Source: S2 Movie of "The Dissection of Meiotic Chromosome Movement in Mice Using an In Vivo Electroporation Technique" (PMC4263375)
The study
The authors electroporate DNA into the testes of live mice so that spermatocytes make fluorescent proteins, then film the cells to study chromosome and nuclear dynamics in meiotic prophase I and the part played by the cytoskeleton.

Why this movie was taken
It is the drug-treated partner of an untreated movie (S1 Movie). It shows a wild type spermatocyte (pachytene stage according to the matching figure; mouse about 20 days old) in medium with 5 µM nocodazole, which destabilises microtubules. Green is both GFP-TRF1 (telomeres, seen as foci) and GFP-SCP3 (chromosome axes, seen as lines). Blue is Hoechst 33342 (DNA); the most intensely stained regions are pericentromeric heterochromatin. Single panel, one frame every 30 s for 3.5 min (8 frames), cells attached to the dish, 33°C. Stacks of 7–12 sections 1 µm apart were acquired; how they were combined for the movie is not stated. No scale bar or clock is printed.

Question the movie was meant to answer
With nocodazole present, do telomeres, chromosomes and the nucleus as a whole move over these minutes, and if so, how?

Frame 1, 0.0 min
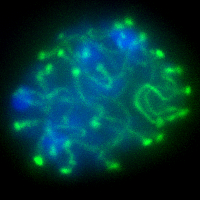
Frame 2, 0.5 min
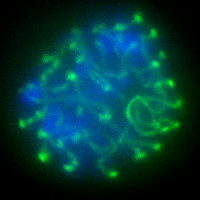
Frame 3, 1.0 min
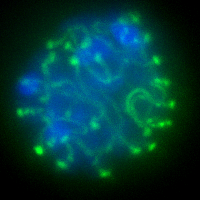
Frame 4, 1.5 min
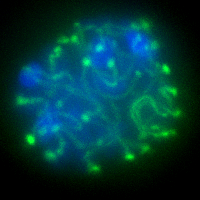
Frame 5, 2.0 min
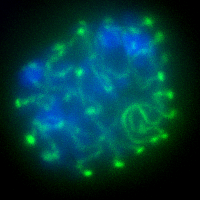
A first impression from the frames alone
The nucleus shortens along one of its own diameters and becomes rounder, beyond what turning in the plane can do. Seen: judged by eye on the contact sheet, the left-to-right telomere distance falls by about 15%, with most of the loss in the first minute and a smaller loss at 3.0-3.5 min. The lower-to-upper distance does not fall and is, if anything, slightly larger than at the start. The decline shows both in the tilted frames (0.5, 2.0, 2.5 min) and in the returned frames (1.0, 1.5, 3.0, 3.5 min), so it is not simply the rocking. Inference: the nucleus or its cell may be rounding up. Established in other cells: microtubule loss releases GEF-H1 and activates RhoA and myosin, so contraction is one candidate. A slow net roll of an elongated nucleus, partial detachment, osmotic change or light damage are others.

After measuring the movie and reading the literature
Drug-treated nucleus starts oval, then quickly rounds
In one drug-treated sperm-precursor cell the nucleus is about 10% longer in the first picture than half a minute later, a probable real change of shape of the kind the authors already report, while its later changes can be explained by the nucleus simply rocking.

The decisive test, true 3D distances between telomeres, cannot be run: only projections exist. The nearest substitute came out partly against the finding. A single rigid nucleus that rocks explains seven of the eight frames, including the small late shortening. Only the first frame resists, so the shape change rests on one interval in one cell.

The first reader saw a nucleus shorten across one diameter and become rounder. The tracks agree: the left-right distance between rim telomeres falls from 173 to 151 px in a minute and ends at 146, while the crossing distance rises from 144 to about 156. A registration that needs no tracking gives the same picture, and turning in the plane cannot produce it.

Rolling out of the plane is the serious rival. Rim telomeres alone cannot exclude it: a rigid body with free depths fits them to 2.4-2.8 px. Interior foci, placed on opposite faces of the nucleus, help. With them, the rigid model predicts 156 px for the first frame instead of 173, and fits it worst; letting only that frame be longer by about 12% and narrower by about 7% repairs the fit. Also, at 1.5 min the interior foci have hardly moved relative to the rim although the diameter is already shorter. A brief real change of shape is therefore probable, about 80%, but not proven. Lasting rounding is not: the DNA outline becomes oval again.

As for cause, the authors report that nuclei keep changing shape in nocodazole and that cytochalasin D largely stops this, with five cells per condition in Figure 6C. The movies I could register fit: one other nocodazole cell changes by up to 11% per step, one cell with both drugs by at most 1.2%, though roll was not separated in either. One swing of that actin-dependent oscillation is the best account, about 55%. No return to the starting shape is seen, so oscillation itself is not shown here.

A start-of-filming effect is the main alternative, about 22%: an untreated cell also begins with its most elongated outline. Extra contraction from microtubule loss is known in non-adherent cells, but the paper finds slightly less shape change with nocodazole than without. Nothing here tests actin or myosin directly. The result is ordinary for this system and scores low.

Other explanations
(1) Start-of-filming effect (settling on the dish, light, temperature or medium): about 22%. For: the change is confined to the first interval, and untreated S1 also has its most elongated outline and a large first step (0.284) in frame 1. Against: not obvious in S9, S10, S12. Drug and settling times are not given.
(2) Rigid elongated nucleus that rolls, alone: about 12%. For: fits frames 2-8 and, with free depths, the rim points of all frames. Against: frame 1 misfit and 17 px short chord once interior foci are included; depth values are fitted, not measured.
(3) One-way contraction from microtubule loss (GEF-H1/RhoA/myosin): about 7%. For: nocodazole makes non-adhering cells contract (PMC2705188). Against: source finds slightly less shape change in nocodazole than DMSO; no continuing trend beyond rocking; S1 lacks the drug.
(4) Acquisition artefact such as movement during the frame-1 stack: about 4%. Both registration and telomeres show it and S12 is stable, but a single frame cannot exclude it.

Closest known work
PMC4263375 (source, opened): nearest. Same cell type, drug and kind of event (changing nuclear outline in nocodazole, actin-dependent, 5 cells per condition). Left as new: only a telomere-based strain for one interval in one cell, and the finding that rocking can account for the rest.
PMC2705188 (opened, passages): nocodazole causes RhoA-pathway contraction in non-adhering cells; whole cells, not nuclei, not meiosis.
PMC4275901 (opened, passages): suspended fibroblasts show slow minute-scale shape fluctuations; contraction blocked by blebbistatin, force fluctuations (0.1-10 Hz) unchanged by nocodazole; cell, not nucleus.
PMC8656277 (search opening only): nuclear envelope deformation with actin/telomere motion in yeast meiosis.

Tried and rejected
Green outline at fixed thresholds: halo changes area by up to about 19% at low threshold. Pure in-plane rotation: rejected, 6-10 px rms. Roll as the cause of the whole change: not rejected by rim points, disfavoured for frame 1 once interior foci are used. Alternating strain after frame 2 as proof of shape oscillation: withdrawn, because rigid rocking fits frames 2-8. Steady shrinkage: area ratio near 1. Fixed-depth tests need the raw z-stacks, which are not available.

